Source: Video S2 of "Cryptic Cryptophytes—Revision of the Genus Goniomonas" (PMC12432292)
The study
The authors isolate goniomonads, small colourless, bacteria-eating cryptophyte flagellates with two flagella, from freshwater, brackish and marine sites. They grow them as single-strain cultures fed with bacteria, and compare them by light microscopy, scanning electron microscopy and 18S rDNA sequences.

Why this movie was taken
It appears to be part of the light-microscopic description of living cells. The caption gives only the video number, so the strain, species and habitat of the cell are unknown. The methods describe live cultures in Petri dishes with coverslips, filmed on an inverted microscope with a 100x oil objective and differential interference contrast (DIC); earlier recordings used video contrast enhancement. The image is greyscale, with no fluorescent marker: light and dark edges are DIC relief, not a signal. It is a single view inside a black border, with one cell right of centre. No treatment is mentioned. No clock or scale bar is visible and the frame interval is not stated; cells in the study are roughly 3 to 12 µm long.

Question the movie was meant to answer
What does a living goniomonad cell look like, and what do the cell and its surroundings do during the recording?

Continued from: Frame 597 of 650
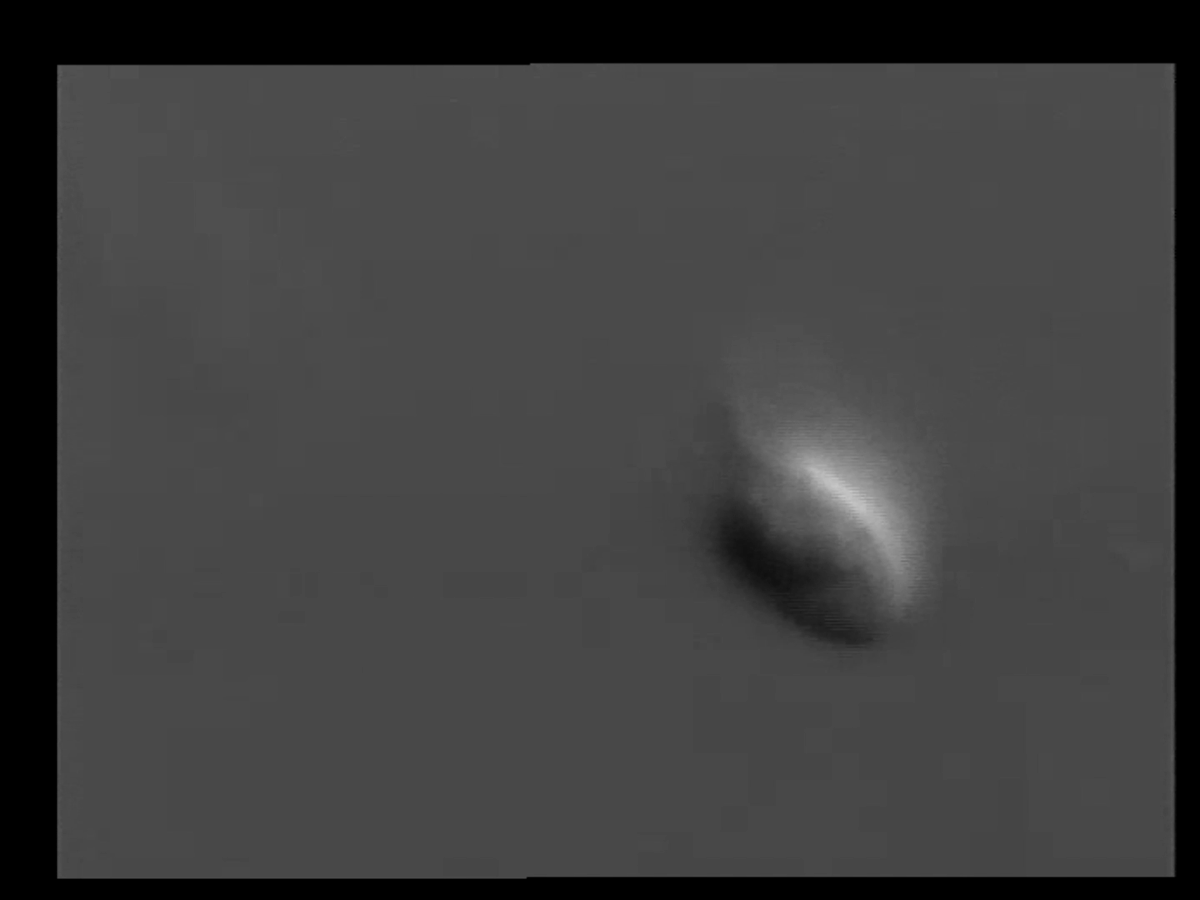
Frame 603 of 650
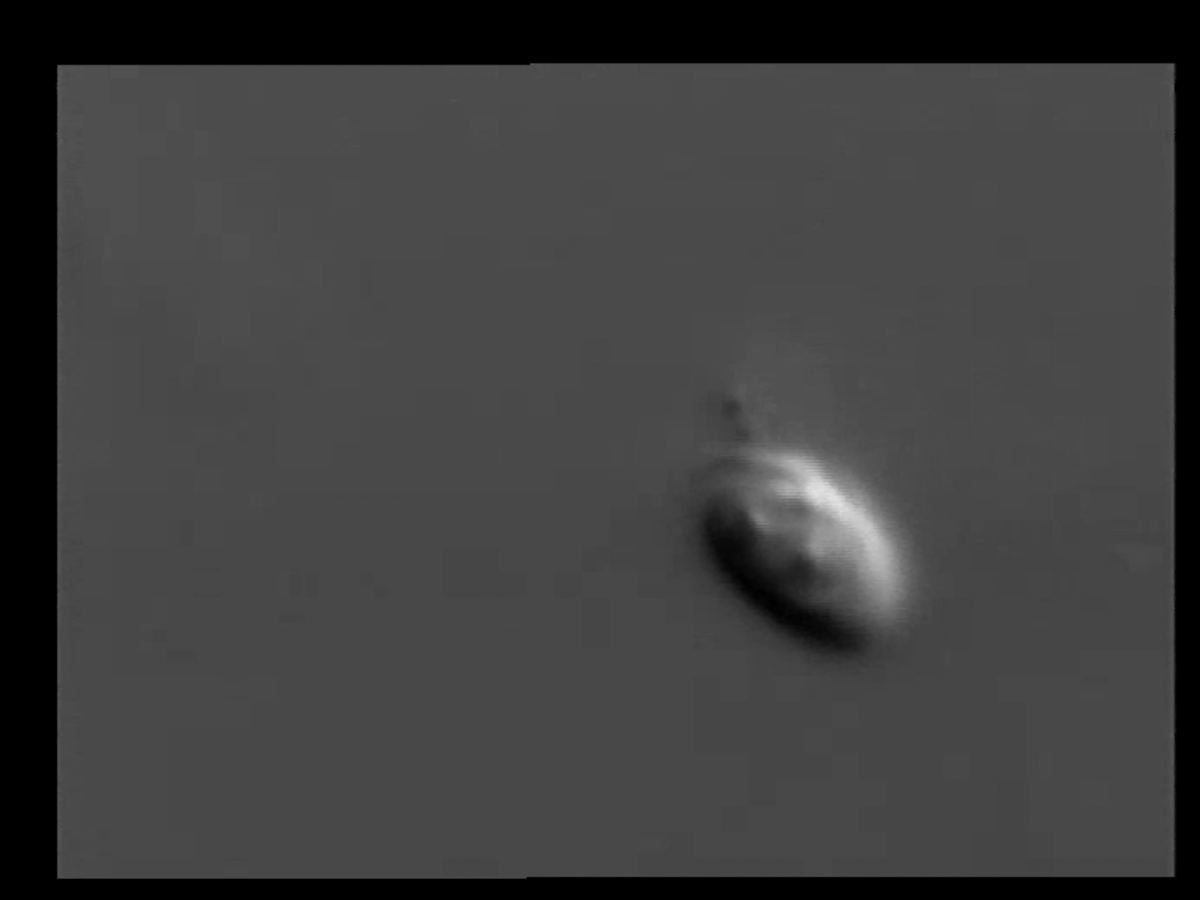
The goniomonad almost stops travelling and levels out, bringing much of its body into the focal plane. Its flanks firm up progressively and the faint haze at the end toward the bacteria shrinks away, while its outline barely shifts. The tilted body has probably settled flatter, through weaker flagellar thrust or renewed surface contact. Refocusing may contribute, since the background is too faint to judge it well.

As that end sharpens, curved ridges and grooves emerge there, with bumps and pits further along the cell. A short row of two beads also appears just beyond it. The beads lie where the bacterial pair sat before the cell tumbled, so they are most probably that pair, still in place, rather than part of the cell. The cell has thus come to rest beside the same bacteria in a new orientation.

The ridges could be the ejectisome band or feeding-depression margin, which makes this end a tentative front, but no flagellum, discharge or prey capture is visible.

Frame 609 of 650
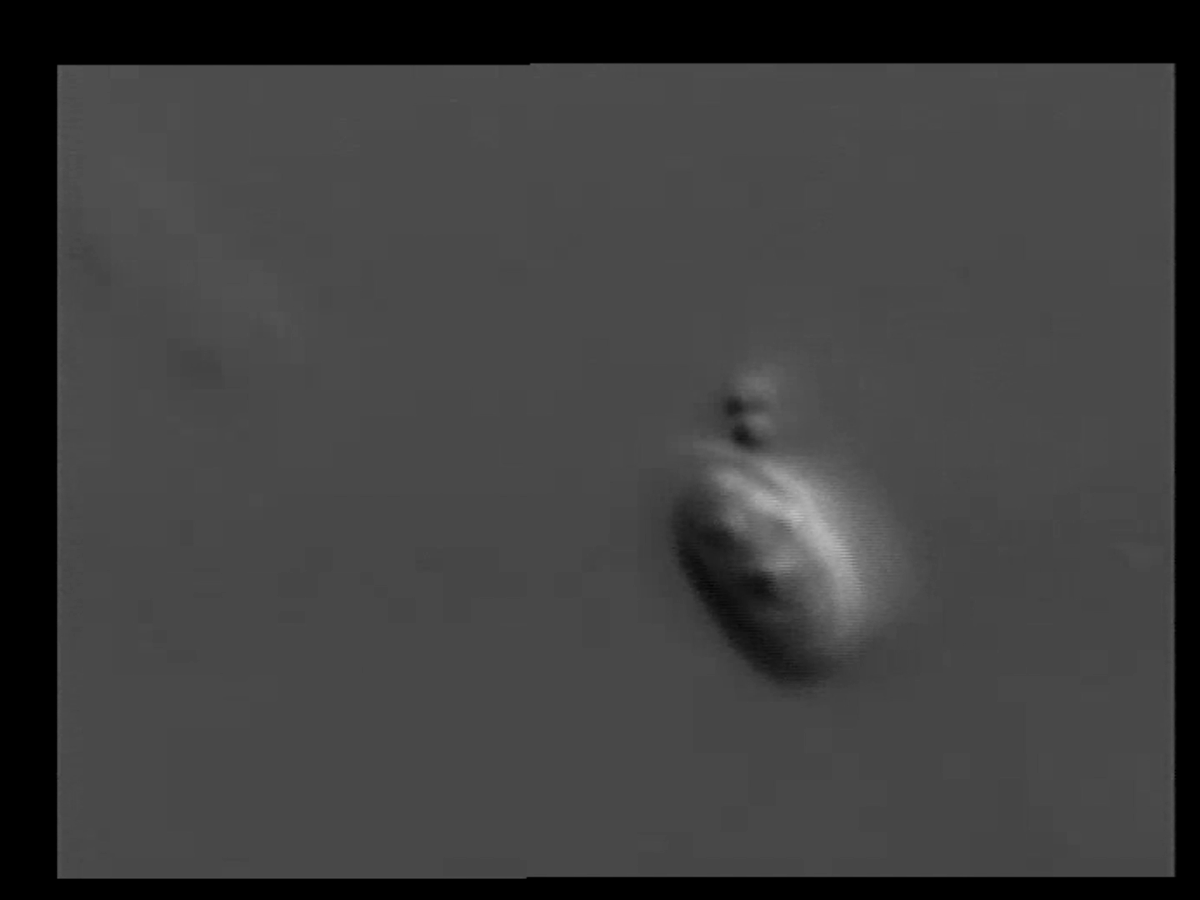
The goniomonad turns mainly about the end beside two small rounded bodies, while its opposite end swings quickly through a short arc. It holds its angle at first, then swings in a brief jerk, marked by interlace doubling on its flanks. The near end slips sideways too, but less than half as far as the far end, so the cell may be loosely tethered or touching the surface there while unresolved flagella push it around; uneven thrust alone could also do this.

The beads beside the cell sharpen into two rounded bodies and hold their position as the cell swings. They are therefore outside it rather than riding on it, which supports their being the bacterial pair it rested beside. Their sharpening suggests that the focus is descending.

Parallel oblique ridges become clearer at the pivoting end, keeping it a tentative front. They could be the ejectisome band or furrow folds. Neither bacterium is visibly captured.

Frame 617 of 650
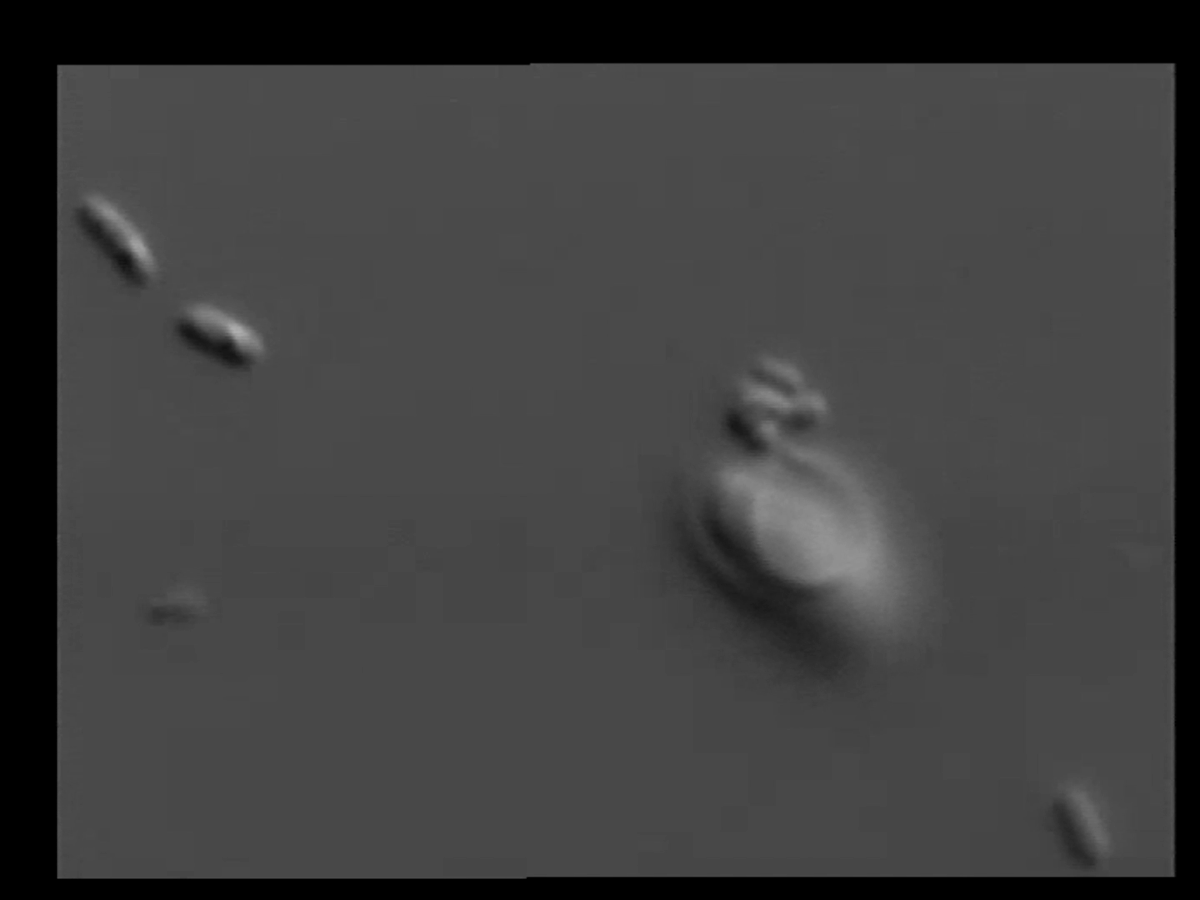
The goniomonad comes close to rest beside the bacterial clump as the focus drops through it to the glass. Its far end carries on very slightly with the last swing and then eases back, and the interlace doubling disappears, so flagellar thrust has probably weakened or the cell has regained surface contact. Its blurring is mainly refocusing, since the distant rods sharpen at the same time.

The two bodies at the cell's near end prove to be part of the larger clump it rested beside earlier. The clump and the distant rods have kept their positions through the tumbling, which suggests they adhere to the glass. No capture is visible.

A rounded rim returns inside the cell's outline in its new orientation. It has turned with the cell, so it belongs to the cell rather than to a separate body beneath it, either as its underside seen near the glass or as a rounded structure low in the body. Curved lines follow the cell along both flanks. They could be flagella lying beside it, but the evenly nested pair on one flank looks more like optical fringes, so they are weaker evidence than the single thread seen at rest.

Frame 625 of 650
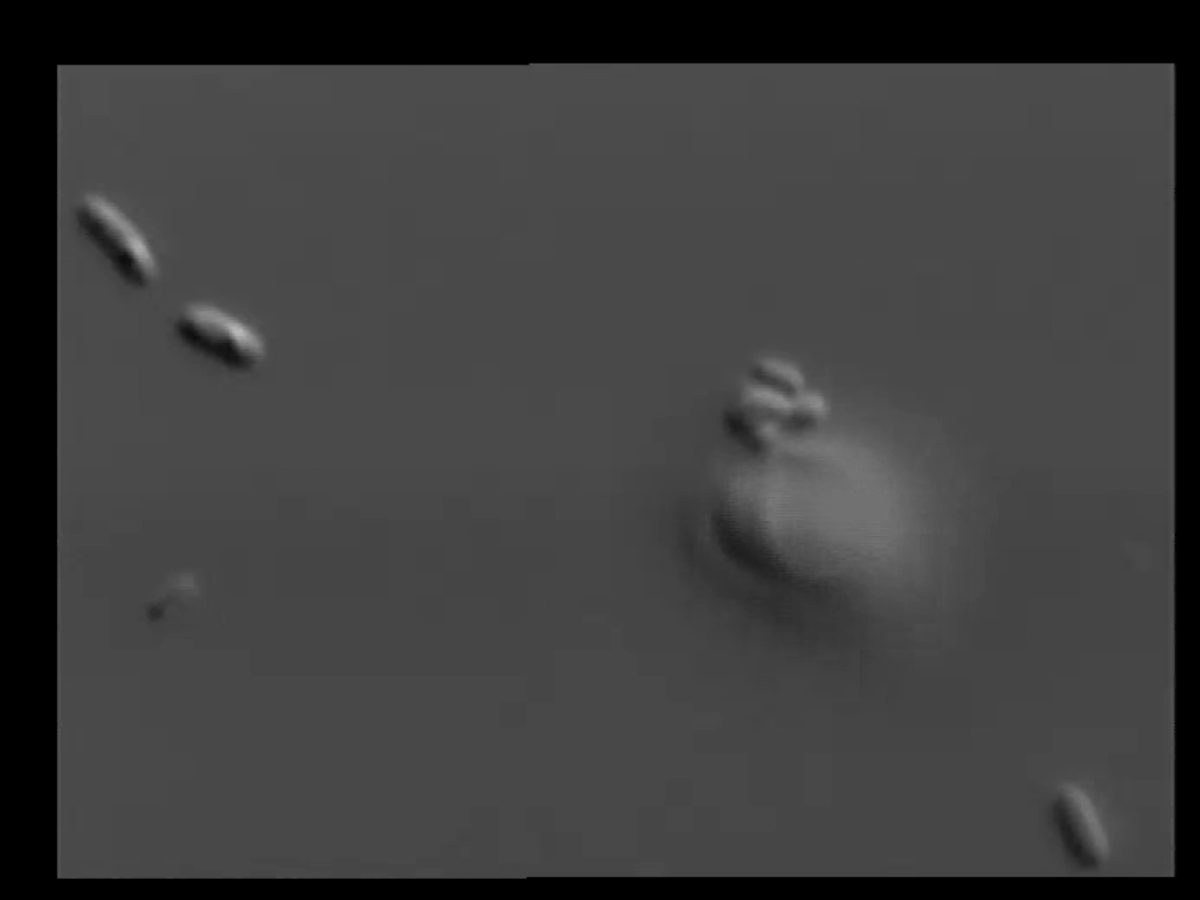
The goniomonad's rest was only a pause: it is moving again, probably lifting its far end off the glass and tilting or rolling while the other end stays near the bacterial clump. It changes little at first, then its long outline broadens into a rounder haze and the far end fades. The distant rods and the clump stay sharp throughout, so refocusing cannot explain most of this. With a stiff periplast, a foreshortened, tilted body is likelier than real rounding. Faint interlace combing inside the cell fits quick movement.

The rounded rim blurs away as the cell changes height, even though the focal plane hardly shifts. It therefore moves with the cell; an underside outline and a rounded body low in the cell would both do this. Renewed flagellar thrust is the probable drive, but no flagellum is resolved.

The clump keeps its arrangement, with no visible capture. Far from the cell, a tiny particle changes angle in place. It sits about half a cell length from where the tiny particle was in the first third of the movie, so either that one has drifted, and was not firmly tethered, or this is another one.

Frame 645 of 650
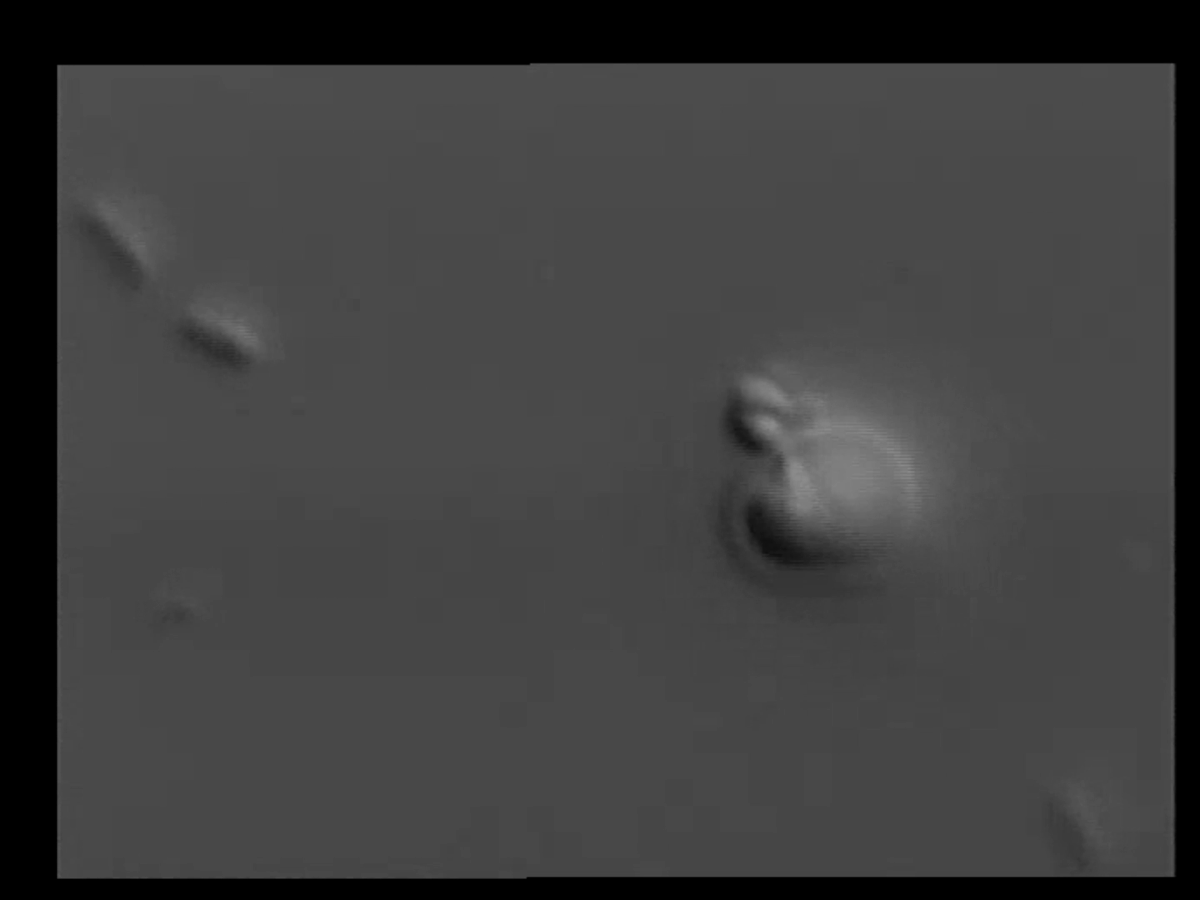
The goniomonad stays beside the bacterial clump but keeps turning, and now shows a short, compact outline that is probably its flattened body tilted partly end-on. Its near-disappearance midway is mostly refocusing: the distant rods and the clump soften too, so the focus probably dips just below the glass. When the rods sharpen again, however, only a small crescent of the cell is defined near the clump, where a broad flank showed before at a similar depth. The cell has therefore reoriented, perhaps with just one end close to the surface.

As the focus rises, its body firms up and a pale ridge runs inward from beside the clump. The ridge could be a furrow margin or body edge; front and rear remain uncertain. Interlace combing on the far flank suggests continuing movement, probably driven by unresolved flagella.

A curved line hugs the other flank. It recalls the flagellum that lay around the front during the long rest, but at this blurred level it could equally be an optical fringe of the tilted body. The rounded pair reappears at this higher level, still outside the cell and uncaptured.

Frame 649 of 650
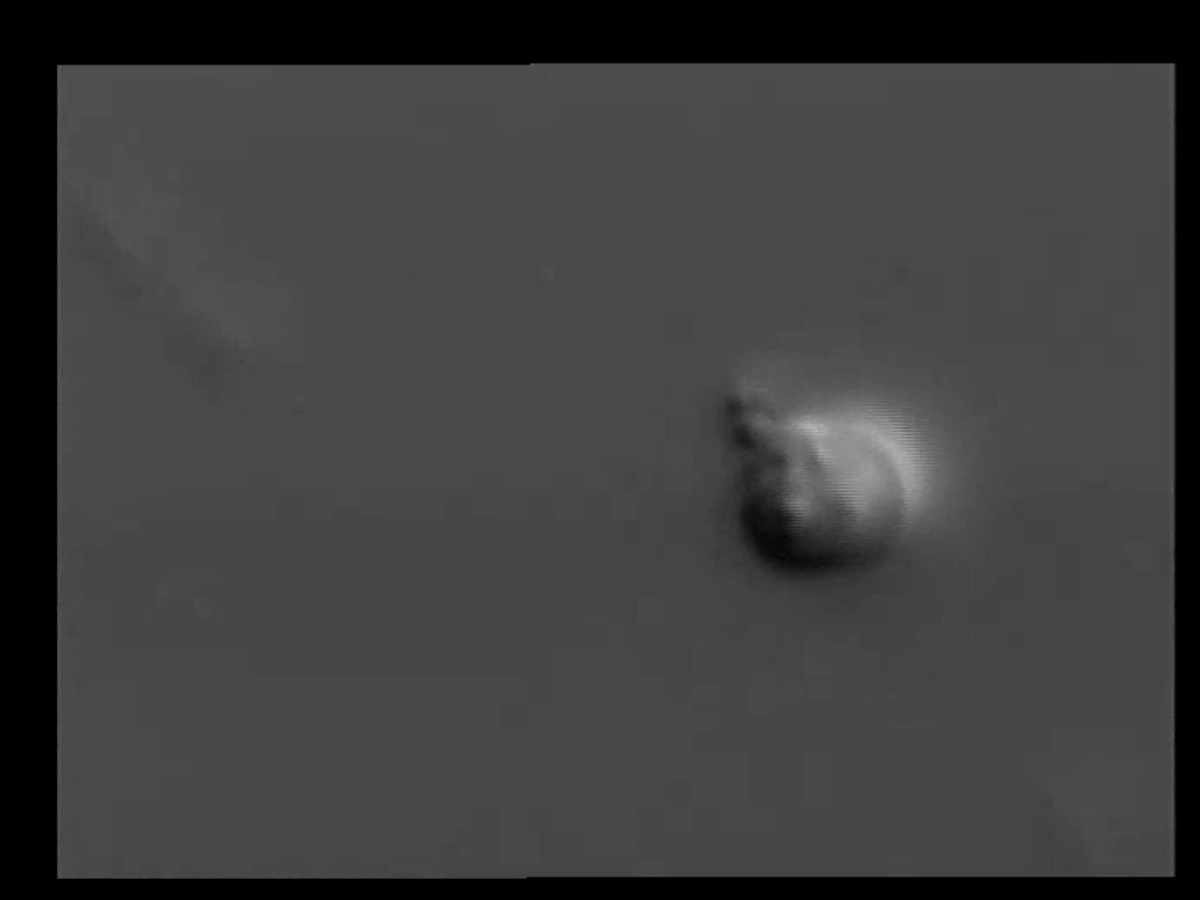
The goniomonad ends the recording beside the bacterial clump, apparently still moving slightly in place, while the focus rises from the glass into its body. Its outline firms up but stays short and rounded at this higher level, where it looked elongated during its long rest. The compact shape is therefore not just a slice near the glass, and supports a stiff, flattened body tipped partly end-on. Interlace combing persists along the far flank and across the interior, so the cell is probably rocking or turning, with unresolved flagella the likely drive.

The pale ridge beside the clump becomes bumpy, with a darker groove alongside it. This could be the furrow margin or the ejectisome band, but its match to the earlier ridge is uncertain, and no discharge is visible.

The curved line around the near flank vanishes as the focus rises. A low-lying flagellum and an optical fringe would both fade this way, so it stays undecided. The bacterial pair blurs but remains outside the cell, so the movie ends without a visible capture.

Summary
A goniomonad is a colourless, bacteria-eating cryptophyte. In other studies its flattened body is stiffened by a periplast, and two flagella move it and bring prey within reach.

From frame 1 to 567 the resident cell rests beside a bacterial clump on the glass. A curved thread around its front, with a free tip at about 19–49, is very probably a flagellum: it moves by itself at about 133, and it differs between frames at the same depth (about 37–57 against 81–83; 501–531 against 283–287). The cell's apparent shrinking and return (about 291–483) come from focus passing through its domed upper side. A ridge and groove just behind the front appear at similar depths on the way up (clearest at about 241–273) and down (by 483), so they are probably fixed structures. A second large body, probably a swimming goniomonad, enters and turns away (about 345–365), and another brief passage follows (about 397–411).

Between 567 and 585 the resident tilts and swings round. It tumbles toward the clump by roughly two-thirds of its width (585–591), partly reverses (593–597), levels out (603), jerks mainly about one end (609) and nearly rests (617). It then moves again and ends compact, probably tipped partly end-on (625–649). Flagella are the likely drive but are not resolved during this movement. No bacterium is visibly captured.

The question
The movie answers the question partly. Frames 1, 241, 483 and 567 show the living cell well: firm, domed, broader at the front and granular inside, with a beaded ridge and groove that are probably the ejectisome band, or else a feeding-furrow margin. Frames 19–49 and 127–209 show one probable flagellum curved round the front. Frames 585–649 show behaviour clearly: after a long rest the cell tilts, travels, reverses, pauses and turns again beside the bacteria. The surroundings change little. The clump and distant rods stay in place on the glass, and presumed swimmers pass at about 345–367 and 397–411. The movie does not separate the two flagella or show their beat, and it does not resolve the nucleus, food vacuoles, feeding or ejectisome discharge. It cannot identify the strain.

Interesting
The resident switches abruptly from rest to tumbling (567–585) without a visible trigger, long after the presumed swimmers have left. Its flagellum already moved and changed posture during the rest, so the rest is not flagellar paralysis. The switch could be spontaneous, between attachment and swimming, or a response to something unseen. The switch is clear; its cause is unknown. High-speed imaging of many undisturbed cells, with and without flow or touch, would test this.

The cell is beside the same clump before and after tumbling (1–567, 603–649). It might be tethered or foraging there, but chance is possible with one cell; my confidence is low. Tracking cells around bacterial clumps and inert beads, with the flagella resolved, would separate these.

The outline shortens and broadens repeatedly during movement (589–603, 625–649), and an elongated form returns by 603. This probably reflects a stiff, flattened body rolling rather than contracting; I am moderately confident. Fast three-dimensional imaging of a membrane-labelled cell could measure whether its true dimensions stay constant.

